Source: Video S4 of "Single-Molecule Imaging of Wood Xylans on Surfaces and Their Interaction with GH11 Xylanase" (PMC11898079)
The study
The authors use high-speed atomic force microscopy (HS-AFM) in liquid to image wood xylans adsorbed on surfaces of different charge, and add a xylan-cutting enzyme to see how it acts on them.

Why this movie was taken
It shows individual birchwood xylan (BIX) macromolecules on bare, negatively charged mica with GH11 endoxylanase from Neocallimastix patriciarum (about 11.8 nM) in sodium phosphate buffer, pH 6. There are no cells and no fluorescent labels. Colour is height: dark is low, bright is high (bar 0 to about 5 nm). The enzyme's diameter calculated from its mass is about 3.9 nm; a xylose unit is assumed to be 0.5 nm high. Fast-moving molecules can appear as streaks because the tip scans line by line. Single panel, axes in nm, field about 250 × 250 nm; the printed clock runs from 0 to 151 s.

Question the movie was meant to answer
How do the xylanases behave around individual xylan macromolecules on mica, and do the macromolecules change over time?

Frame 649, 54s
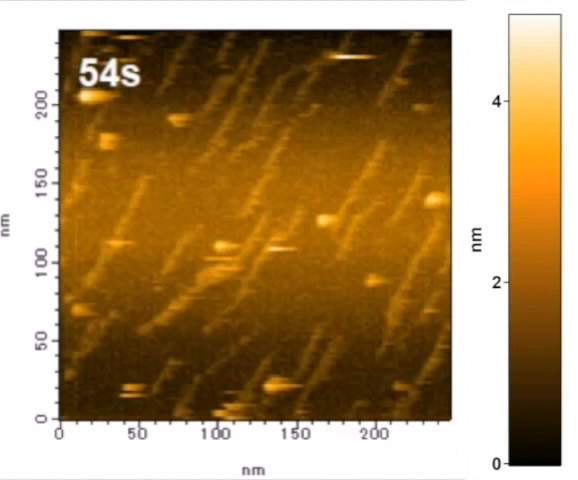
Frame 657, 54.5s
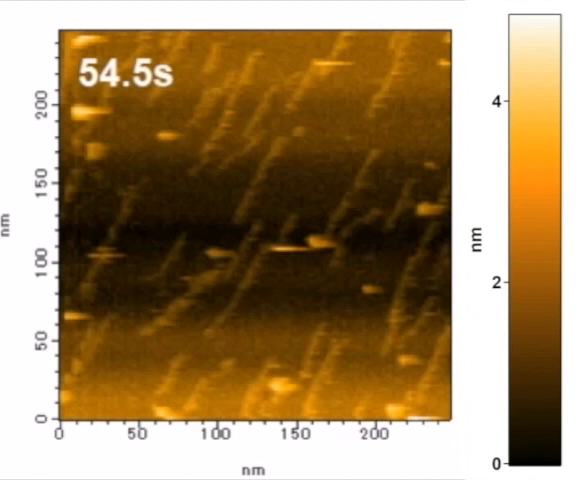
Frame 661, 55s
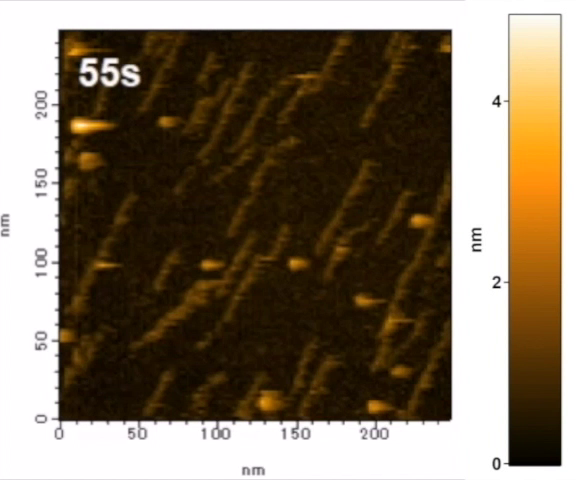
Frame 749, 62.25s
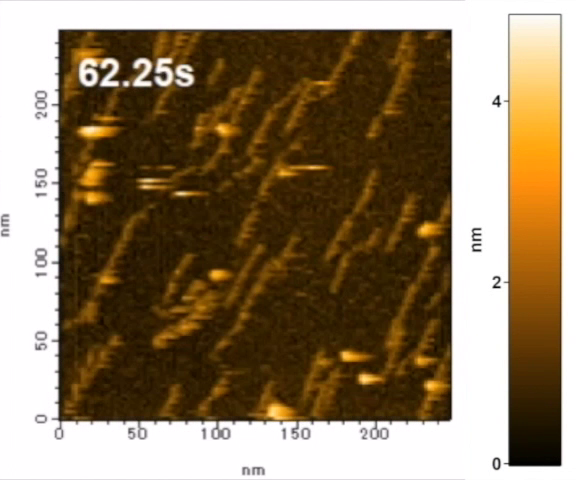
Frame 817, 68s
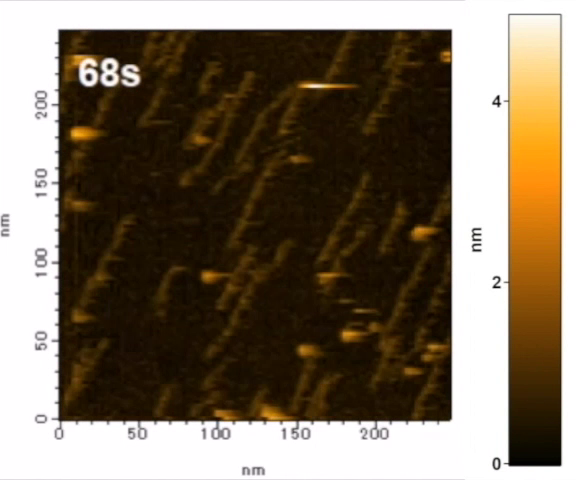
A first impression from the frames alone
Associated xylans loosen, draw together and leave the mica as one unit within about a quarter of a second. Seen: the group spreads from about 59 s, contracts to a smaller cluster at 64.25 s with a second tall body at its edge, and is gone at 64.5 s. A straight rod at its flank and a short xylan beside it stay. Singly adsorbed rods resist for the whole movie, while the associated material goes all at once. Inference: chain-chain contacts may outweigh chain-mica contacts here, so the group is a cooperative unit held by few surface anchors. Losing the last anchor, through thermal motion, the tip or the enzyme, would release it all. Gradual digestion would predict progressive loss of area, which was not seen.

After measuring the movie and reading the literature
Loose xylan clump leaves mica all at once
A loose, wobbling heap of wood-sugar chains that had sat on the mineral surface for 64 seconds vanished between two consecutive images 0.25 s apart while the flat-lying chains beside it stayed; a smaller heap did the same in a film without enzyme, but five of seven measured multi-chain patches stayed put.

What is missing comes first. Neither tip force, retrace, raw heights nor an inactive-enzyme film is available, so the cause of this event is untested. And the test I could run on the reader's general idea went against it: of seven multi-chain patches measured in two birch films, two left and five stayed. Being associated does not by itself make chains leave.

The event itself is real. Most birch xylan lies flat as thin rods. One patch left of centre is a broad, restless heap of about 730 nm3 from the first frame. After registration on the rods its volume is 716 nm3 at 64.0 s, 748 at 64.25 s and 85 at 64.5 s, and it never recovers; 25 of 25 other features survive the step. The two frames are consecutive, 0.25 s apart.

Two details need correcting. The 'spreading' at 59 s is a recovery: the heap had shrunk to about 446 nm3 after a gross height disturbance at 53.5 s and regained its size as the field was panned. And the last half second has a prelude: a 3.2 nm body reaches the lower edge at 64.0 s, and the heap draws together while total volume stays level. That fits compaction before release, not digestion.

The enzyme is probably not required. Twelve earlier sampled frames hold tall-body contacts without loss, and in the enzyme-free film S1 one clump falls from 261 to 69 nm3 between consecutive AFM frames with no field shift. Two other S1 clumps persist, and some of the lost one may have re-joined the bundle beside it. The two beech films showed no comparable heap in the frames viewed.

I favour a weakly anchored, loop-rich clump that desorbs, probably helped by the tip. Against a tip accident, rod width and height do not jump at the loss and there is no streak; for it, rod height rose about 2 s earlier. A spot of about 80 nm3 appears on another cluster, but begins a frame before the loss and is far too small to be the heap. Stronger chain-chain than chain-mica contact, and a single last anchor, remain inference.

The source paper shows no still of this film and does not report the loss. The nearest opened paper shows HS-AFM detaching single-link proteins. What remains new is two one-frame xylan clump losses, a modest caution that material can leave uncut.

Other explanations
1) Enzyme-triggered release (cut or displaced contact), about 15%. FOR: a 3.2 nm body arrives 0.5 s before the loss and the clump compacts with it. AGAINST: 12 earlier sampled frames hold tall-body contacts at the group or its edge without loss; S1 loses a clump without enzyme. Untested: inactive enzyme.
2) Tip sweep or pick-up as sole cause, about 20%. FOR: operator/feedback interventions at 53.5, 58.25 and about 60 s; rod height rose from about 0.55 to 0.7 nm from 62.25 s, before the loss. AGAINST: rod width 6.3 -> 6.1 nm and height 0.72 -> 0.74 nm do not jump at the loss; no streak; no clump reappears in the field, and the only gain, about 80 nm3 on the upper cluster, starts a frame earlier. Not separable from tip-assisted desorption without force data.
3) Progressive digestion, under 3%: volume is level for 64 s apart from a reversible dip; no fragments remain.
4) Video artefact (pan, splice, contrast), under 2%: registration differs by 0-4 px across the event and the rods are unchanged.

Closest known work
Nearest, PMC7496922 (passages opened): HS-AFM scanning dissociates bound streptavidin, less when held by two links than one. Same: weak or few-anchor attachment is lost under the tip in a discrete step. Differs: defined protein-ligand bonds on DNA origami.
PMC12123461 (passages opened): HS-AFM of peptide-array desorption, from ends, middle and row by row, set by surface and lateral contacts. Differs: progressive unzipping, not one-step loss of a loose clump.
PMC11898079 (source, opened): same data; tip-moved segments and loose loops stated, clump loss not.
PMC6143511 (passages opened): single rubber chains moving on mica; the passages read describe no clump loss.
PMC7601496, PMC7708982 (abstracts only): desorption-rate theory; loops-to-trains transition.
Left as new: two observed one-frame losses of xylan clumps from bare mica, one with and one without enzyme.

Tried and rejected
- k/3 clock: rejected; printed labels show 0.25 s frames with every fourth skipped.
- Left-rod volume control: polygon returned zero throughout; discarded.
- S1 chain registration before file frame 226 fails at a pan (quality 0.21-0.23), so the low early values for the S1 boxes are not used.
- 60.0 s low value (frame 721) is a registration failure (0.17).
- Pan artefact: real 50 nm pans at 58.25-60 s, none at the loss.
- Feedback disturbance at the loss: none found, though the same movie shows an obvious one at 53.5 s.
- Re-adsorption nearby: upper cluster gains a roughly 80 nm3 spot, too small and one frame too early to be the clump.
- 'All associated material goes at once': rejected, 5 of 7 patches persist.

